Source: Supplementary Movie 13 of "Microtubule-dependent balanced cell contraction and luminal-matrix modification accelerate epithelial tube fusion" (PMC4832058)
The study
The authors film living Drosophila embryos in which tracheal branches meet and join through a pair of tip cells called fusion cells (FCs), and test what the cytoskeleton, cell adhesion and secretion do in this process.

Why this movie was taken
It compares a control FC pair (top panel) with a pair expressing Spastin, a microtubule-severing protein (bottom panel). Green is E-cadherin-GFP (cell adhesion sites); magenta is tagRFP (labels the expressing cells). The esg_FC-Gal4 driver also labels the peripheral amnioserosa (pAs). Each panel shows one fusion event in one metamere as x-y and x-z stacks, presumably x-y above x-z. Vertical lines mark adhesion sites: L and R, the left and right FC–stalk cell boundaries, and C, the FC–FC contact site. The red and yellow triangles are not explained. 44 frames; the printed clock runs from 0 to 7 min 10 s, about 10 s per frame. The scale bar is unlabelled, probably 10 µm as in the related figure.

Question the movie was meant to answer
How do the positions of L, C and R change over time in each FC pair, and does Spastin expression make a difference?

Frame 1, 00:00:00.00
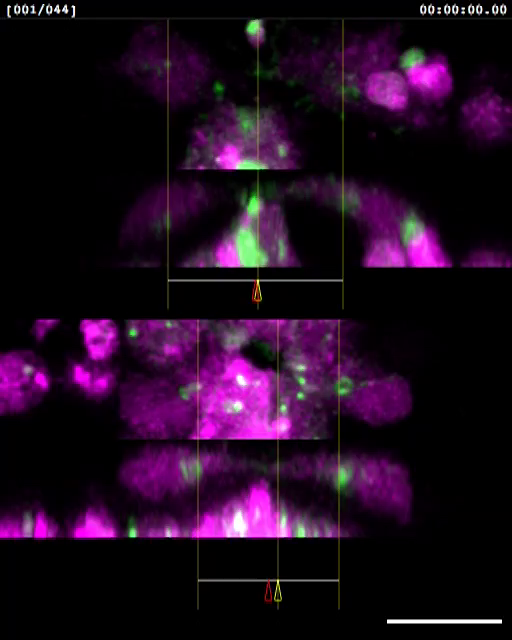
Two tracheal branches are joining through a pair of fusion cells (FCs), one at each branch tip. Each FC is held by two sets of adherens junctions: the older junction with its stalk cell (L or R) and the new FC–FC contact (C). In the tracheal dorsal trunk, the existing lumens grow along actin and microtubule tracks through the FCs toward the contact before one continuous lumen opens (PMC5028017). Spastin severs microtubules, so the lower pair tests whether microtubules are needed for the junctions to close in, and to do so evenly.

Both pairs have already met but remain extended. In x-z, tagRFP shows each pair as a thin bridge above brighter cells, probably peripheral amnioserosa. The FC bodies already reach several µm beyond L and R, so L–C and C–R measure junction spacing, not whole cell length. The control's L and R lie about 15 µm apart if the bar is 10 µm, with C almost midway. The Spastin pair starts shorter, about 12 µm, and its left side is longer than its right. The red triangle seems to mark the L–R midpoint and the yellow one C. E-cadherin is clear at the Spastin pair's stalk boundaries, ring-like at R, but faint at C; in the control, the strong central signal lies mostly in the cells beneath. No lumen connection can be judged yet.

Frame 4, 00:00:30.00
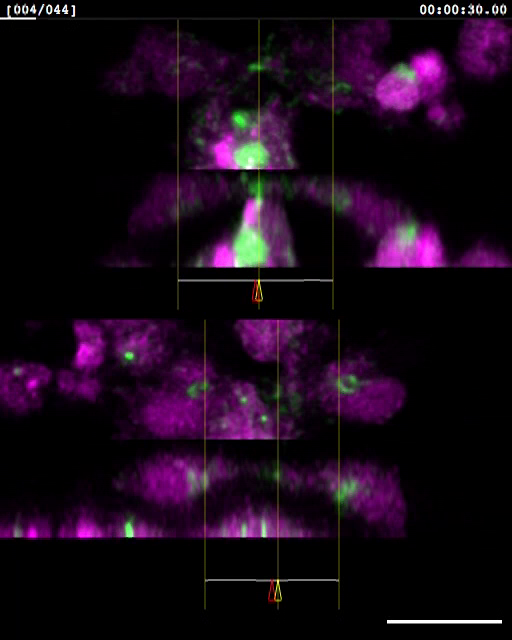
The control FCs now draw their stalk junctions in toward the contact by similar net amounts. The L–R distance falls from about 15.2 to 13.5 µm (taking the bar as 10 µm), with the fastest step in the first 10 s. The two sides move in turn: L–C loses about 0.9 µm in those first 10 s, then C–R loses about 1 µm over the next 20 s. This roughly balanced retraction suggests similar pulling within both cells. The frames are re-centred from one to the next, so they cannot show whether C itself stays still in the embryo; only the spacings are reliable. E-cadherin now stands out as a short plaque at C, distinct from the bright mass in the cells beneath.

The Spastin pair shows no clear shortening. Its span wavers between roughly 11.7 and 12.4 µm, and C stays off-centre, nearer R. E-cadherin persists at L and as a ring at R, with a faint patch at C, so its junctions have not visibly come apart. Weaker microtubule-dependent shortening could explain the difference, but this pair began shorter and may be at another stage.

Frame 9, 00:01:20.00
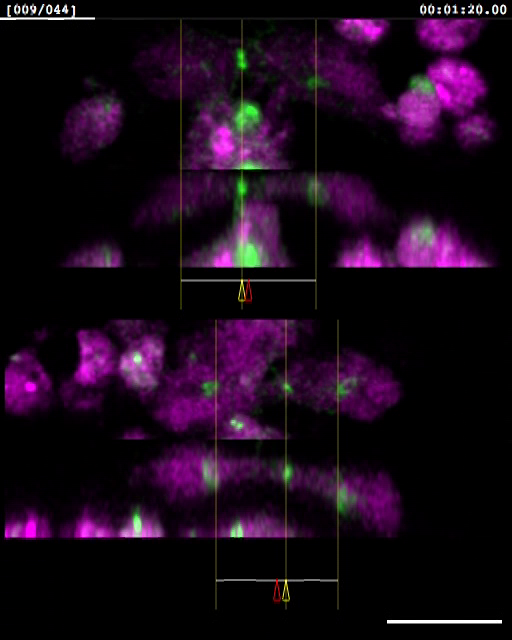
The control pair keeps shortening, but the work has shifted to one side. L–C falls from about 7.1 to 5.3 µm, mostly in the first 20 s, while C–R stays near 6.4–6.9 µm. The retraction is thus taken up between the left stalk junction and the contact, which stays intact throughout. Because this trims the side that was longer, C crosses the midpoint, but it stays within about 0.7 µm of it.

The Spastin pair now shortens modestly, from about 11.6 to 10.6 µm. Its already shorter right side loses most, about 5.3 to 4.5 µm, leaving C further off-centre. Microtubule loss may impair coordination between the cells, though one pair and its uneven start cannot prove this.

E-cadherin becomes more concentrated at C in both pairs, but unequally: the control builds an upright plaque almost 2 µm long, while the Spastin contact is still a spot under 1 µm. The new junction is therefore forming even with Spastin, only less far along, although the two panels may be displayed at different brightness. No continuous lumen can be seen.

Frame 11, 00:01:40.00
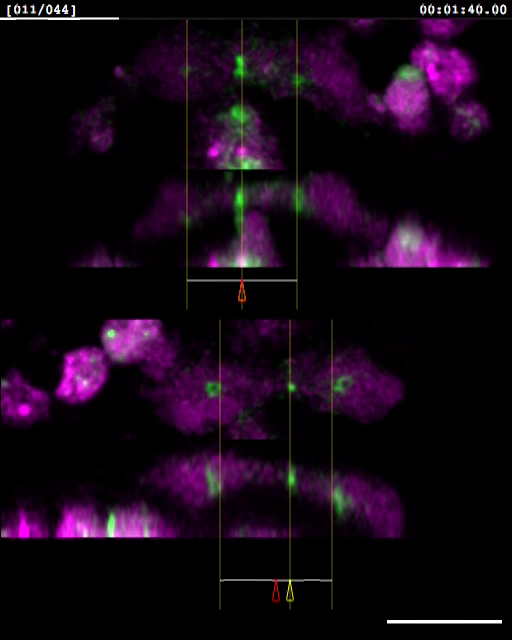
The control pair now evens itself out: its right side, which had lagged, closes by about 1.6 µm in 20 s (6.4 to 4.8 µm), while the left trims only about 0.5 µm. L–R falls from about 11.7 to 9.6 µm, leaving C exactly at the midpoint. The two sides thus shorten in turns, and the longer one catches up. Length-dependent pulling, or tension balancing through the shared contact, could produce this. E-cadherin holds as a tall plaque at C, about 2 µm, and is clearer at R, so adhesion holds under the fast shortening.

The Spastin pair also shortens, about 10.6 to 9.7 µm, but the shorter right side again supplies nearly all of it (4.5 to 3.7 µm) while the left stays near 6.1 µm. C therefore drifts further off-centre, from 0.8 to 1.2 µm. Its three junctions remain distinct: E-cadherin forms rings at both stalk boundaries but only a small spot, under 1 µm, at C. At a matched L–R distance, the Spastin contact thus looks less built up than the control's. Spastin has clearly not abolished contraction here; what differs is the balance between partners and probably the growth of the contact.

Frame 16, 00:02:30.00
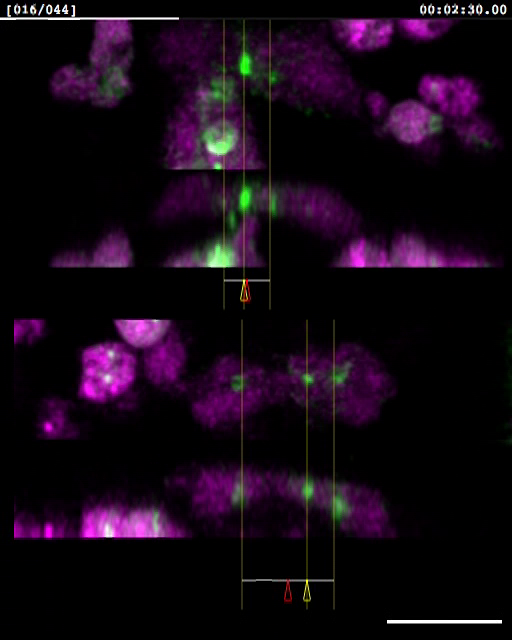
The control FCs have entered their fastest phase, collapsing together so that both stalk junctions close in on the contact. L–R falls from about 9.6 to 4.0 µm, and its rate roughly doubles after the first 20 s, to about 1.4 µm per 10 s. The left side gets slightly ahead at 2:10, the right catches up by 2:20, and C stays within about 0.4 µm of the midpoint. This fits the earlier idea of mutual balancing. E-cadherin thickens into a dense plaque at C, probably because the contact is compacting or gaining adhesion protein. The faint L junction is less certain than R. The tagRFP-labelled pair now spans about 18 µm, down from about 22 µm at 1:20, so the cell bodies shorten along with the junction spacing.

The Spastin pair shortens more slowly, from about 9.7 to 8.0 µm. C briefly moves back toward the midpoint around 2:00, then the right side drops to about 2.4 µm while the left stays near 5.6 µm, widening the offset to about 1.6 µm. The junctions persist, but E-cadherin at C remains a spot of about 1 µm. One partner still retracts well while the other lags; microtubules probably help match the two. Neither pair shows a continuous lumen.

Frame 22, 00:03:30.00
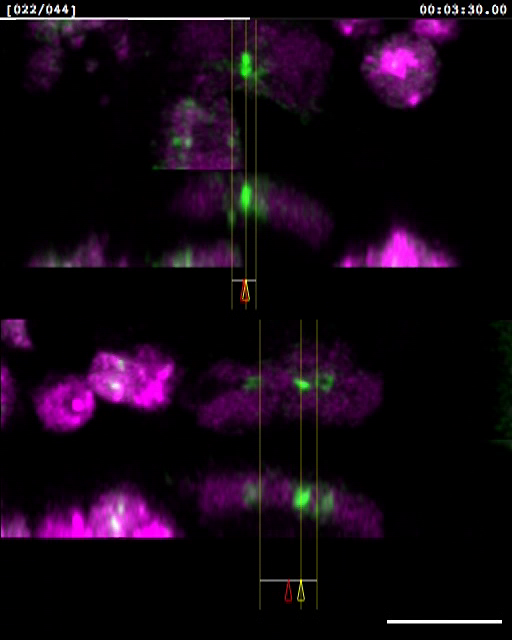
The control fusion cells (FCs) are finishing convergence, and their pull is now weak or resisted. L–R narrows from about 4.0 to 2.1 µm at only about 0.3 µm per 10 s, and C stays within about 0.4 µm of the midpoint. The stalk junctions nearly merge with the dense E-cadherin plaque, probably because little cytoplasm remains between them to compress. The tagRFP-labelled pair shortens too, from about 18 to 13–14 µm, so the cell bodies really contract, yet they still reach well beyond L and R.

The Spastin pair is now the faster one, closing in uneven steps from about 8.0 to 5.0 µm. The lagging left side supplies most of this (5.6 to 3.6 µm; right, 2.3 to 1.4 µm). C's offset falls to about 1.1 µm, yet the left:right ratio remains near 2.5, so the imbalance is scaled down rather than corrected. E-cadherin at C stays a small spot until about 3:10, then brightens abruptly by 3:20–3:30 until it far outshines the stalk rings. The control contact was already dense by 2:30, so with Spastin the contact builds up later but does not fail. Spastin therefore appears to delay and unbalance convergence, probably through microtubule loss, without blocking it. Neither pair shows a continuous lumen.

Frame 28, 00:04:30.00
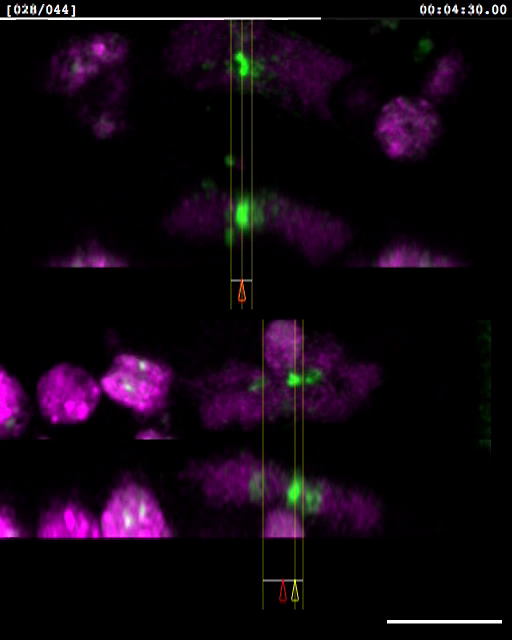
The control fusion cells (FCs) have reached a plateau. L–R wavers between about 1.4 and 2.1 µm with no sustained trend, and C stays within about 0.3 µm of the midpoint, so the remaining gap is probably limited by junction thickness and leftover cytoplasm. The dense E-cadherin plaque persists but no longer stays straight: it is more than 2 µm long and kinks sideways, so the contact is still being reshaped after L and R stop moving.

The Spastin pair keeps converging until about 4:10, then stalls near 3.4 µm, down from 5.0. Both sides close by similar amounts (left 3.6 to 2.8 µm, right 1.4 to 0.7), so C remains about 1 µm off-centre after a brief approach to the midpoint at 4:00. Because the right gap is nearly gone, the imbalance is no longer simply scaled down, as I said earlier. The R ring now almost abuts the C plaque while L stays separate, suggesting that one FC has nearly finished before its partner. Impaired microtubule-based coordination could explain this, but the stall is too short to call final. Neither pair shows a continuous lumen.

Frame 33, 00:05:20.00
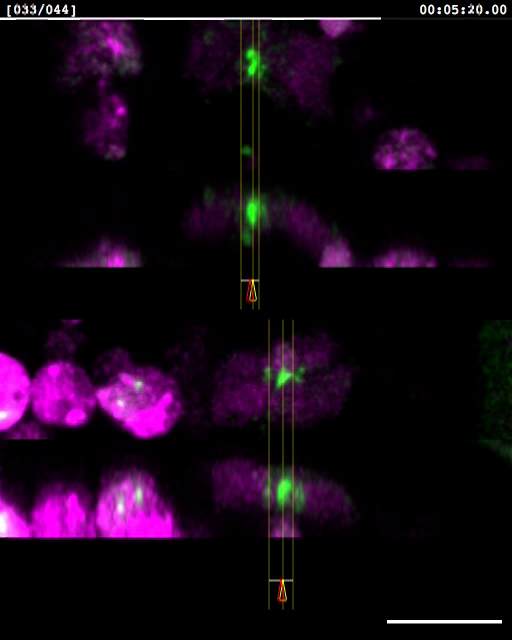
The Spastin pair's lagging side now catches up abruptly, so the stall I described was only a pause. Within the first 10 s the marked left gap halves from about 2.8 to 1.5 µm, bringing L–R from about 3.4 to 2.4 µm and C to within about 0.3 µm of the midpoint. The L junction's own E-cadherin patch makes the same jump, about 3.2 to 2.1 µm from C, so the movement is real. The patch at R keeps its distance from C, so the slight widening marked there is probably tracking noise. A resistance may have given way on the left side, though this is a guess. The L patch then creeps on to about 1.3 µm from C, matching R, while the tagRFP-labelled pair shortens from about 16 to 12 µm. Adhesion survives the jump.

The control's L–R distance holds at about 1.5–1.8 µm, but its contact plaque stretches to almost 3 µm at 5:00 and bends into a hook by 5:20. The Spastin plaque stays compact, about 1.2–1.4 µm. Both pairs therefore reach similar compact, near-centred spacings, which supports Spastin making convergence later and uneven rather than blocking it, perhaps through remaining microtubules or actomyosin, but their contacts differ in shape. A continuous lumen still cannot be seen.

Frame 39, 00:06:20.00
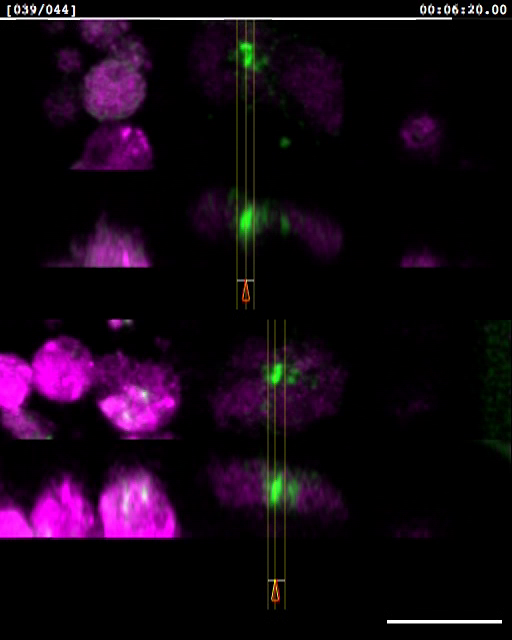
Both fusion cell pairs are now holding a compact state rather than converging further, but the control's contact is being reshaped. Its E-cadherin plaque curls into a clear hook at 5:30 and stays bent, with one arm folded over at 6:20. It could be opening around a future lumen, as E-cadherin in the dorsal trunk later spreads from the FC contact to the neighbouring junctions (PMC5028017), or it could simply be buckling; no luminal marker is here to decide. The Spastin plaque stays a short, nearly straight bar.

In the Spastin pair, L–R eases from about 2.1 to 1.5 µm, passing through roughly 1.4 µm at 5:50 before reopening slightly. Most of the net change is on the left, so the formerly lagging side is now no longer than the right (about 0.6 versus 0.9 µm), and C lies within about 0.2 µm of the midpoint. The long-lived asymmetry has gone, at least at this resolution.

The control wavers between about 1.5 and 2.1 µm with C nearly centred, so differences in spacing between the pairs now fall within junction thickness and tracking noise. The Spastin pair keeps a separate patch near R, so its junctions lie close together but have not visibly merged. These markers cannot show whether the luminal membranes have fused.

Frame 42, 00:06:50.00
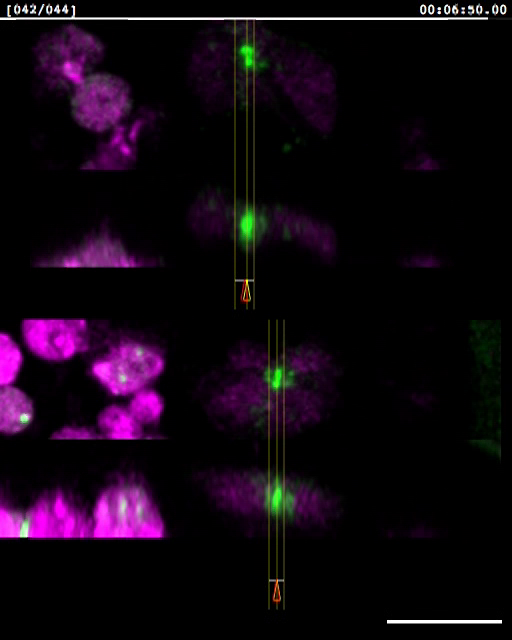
Both fusion cell pairs stay locked in their compact state, with no further convergence beyond the tracking noise. The control L–R distance wavers around 1.3–1.7 µm and C stays within about 0.4 µm of the midpoint. Its bent E-cadherin plaque looks almost like a closed loop with a dimmer middle at 6:30, but is a plain bar again at 6:40, so this cannot be taken as a lasting ring. The Spastin pair holds at about 1.3–1.5 µm, with left and right gaps nearly equal (about 0.7 µm each), so its late recovery of symmetry is holding even though microtubules are presumably still being severed.

In the Spastin pair, the E-cadherin patch near R now lies against the C plaque and is harder to tell apart from it. The stalk and contact junctions are probably packed side by side, although patches this close would blur together in x-z even without merging. In both pairs, tagRFP-labelled FC bodies still flank the plaque. The brighter rounded cells nearby, probably peripheral amnioserosa, shift and rearrange while the FC junctions keep their spacing, so the compact state is not visibly disturbed by its neighbours. Lumen continuity still cannot be judged.

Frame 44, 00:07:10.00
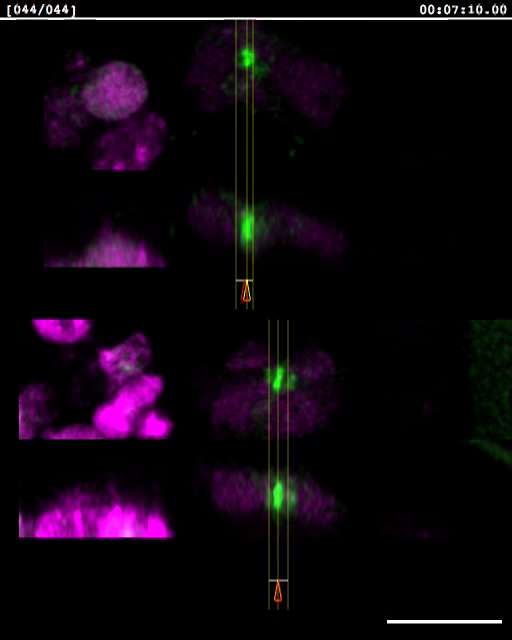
Both fusion cell pairs end the movie compact and nearly centred, with no further convergence. The control junctions stay within noise: L–R goes from about 1.6 to 1.1 and back to 1.5 µm, and C ends about 0.3 µm from the midpoint. Its E-cadherin plaque ends shorter and stockier, about 1.6 µm long. In the Spastin pair, L–R widens slightly, from about 1.3 to 1.7 µm, first on the right and then on both sides. C ends almost exactly centred. This is too small to call re-extension, but the E-cadherin patch at R is again distinct from the C plaque, so the blending I noted at 6:50 was probably blur rather than junctions merging.

Overall, the control pair converged quickly, with its partners correcting each other, and its contact became dense early and later bent. The Spastin pair converged later and in steps, with a long-lasting imbalance and a contact that became dense late, but reached a similar endpoint. Microtubules therefore probably help time and coordinate junction movement, although one pair per condition with unequal starts cannot prove it. Persistent E-cadherin argues against adhesion failure, but lumen fusion remains untested.

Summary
Two tracheal branches join through a pair of fusion cells (FCs), whose stalk junctions (L and R) converge on the FC–FC contact (C). Distances assume a 10 µm bar. Control L–R fell from about 15.2 µm at 0:00 to 9.6 at 1:40 and 2.1 at 3:30, then held near 1.5 to 7:10. Its two sides often moved in turns, but C stayed within about 0.7 µm of the midpoint. The Spastin pair began at about 12.3 µm, barely moved for 30 s, then fell to 9.7 at 1:40 and 5.0 at 3:30. It paused near 3.4 at about 4:30, jumped to 2.4 within 10 s and reached about 1.5 by 6:20. Its left side lagged until that jump. E-cadherin condensed at C in both pairs, so adhesion formed and held, but later with Spastin: at 1:40 the contact was a spot under 1 µm against about 2 µm in the control, and it became dense only after 3:10. Microtubules probably help balance this movement and build the contact. Actomyosin probably supplies the pull: the legend of another movie in this study (Movie 7) reports that FCs with inhibited myosin fail to contract. Luminal membrane fusion was not visible.

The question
In the control, L and R closed quickly on a nearly central C. With Spastin, they closed more slowly and in steps, with C off-centre toward R until about 4:40. The frame at 1:40 gives a fair comparison, because both spans are then similar (9.6 and 9.7 µm): the control reached 2.1 µm at 3:30, the Spastin pair only around 5:20, at about half the average speed. The 6:20 and 7:10 frames show similar compact endpoints. Frames are re-centred, so spacings are reliable but absolute movement of C is not. The movie describes the spacings clearly but answers the Spastin effect only partly: there is one pair per condition, the Spastin pair starts asymmetric, and microtubules are not imaged.

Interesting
1. The FC bodies shorten with their junctions but not as completely. The tagRFP-labelled pair shrinks from roughly 22 µm (1:20) to 12 µm in the control and from 25 to 11 µm with Spastin, around a final L–R gap of about 1.5 µm. The stalk tips may push into FC bodies that wrap around them. I am fairly confident of the geometry, less so of the wrapping. Membrane labels in separate colours for FC and stalk cells would test it.

2. The Spastin pair's left junction jumped inward by about 1 µm just after 4:30, while the E-cadherin patch at R kept its distance from C. A resistance on the lagging side may have given way. Confidence is high for the jump and low for the cause, since this is one event. Faster imaging with myosin and microtubule reporters, plus laser cutting at L or C, would test it.

3. The control's contact plaque lengthened to almost 3 µm at 5:00, bent into a hook at 5:20–5:30 and briefly looked loop-like at 6:30, while the Spastin plaque stayed a short bar. E-cadherin rings at the Spastin stalk junctions (R at 0:00, both at 1:40) may surround existing lumen ends, so the control contact could be starting to open in the same way, or merely buckling. Confidence is moderate for the shapes and low for the meaning. Super-resolution imaging with apical membrane and luminal markers, filmed longer, would test it.

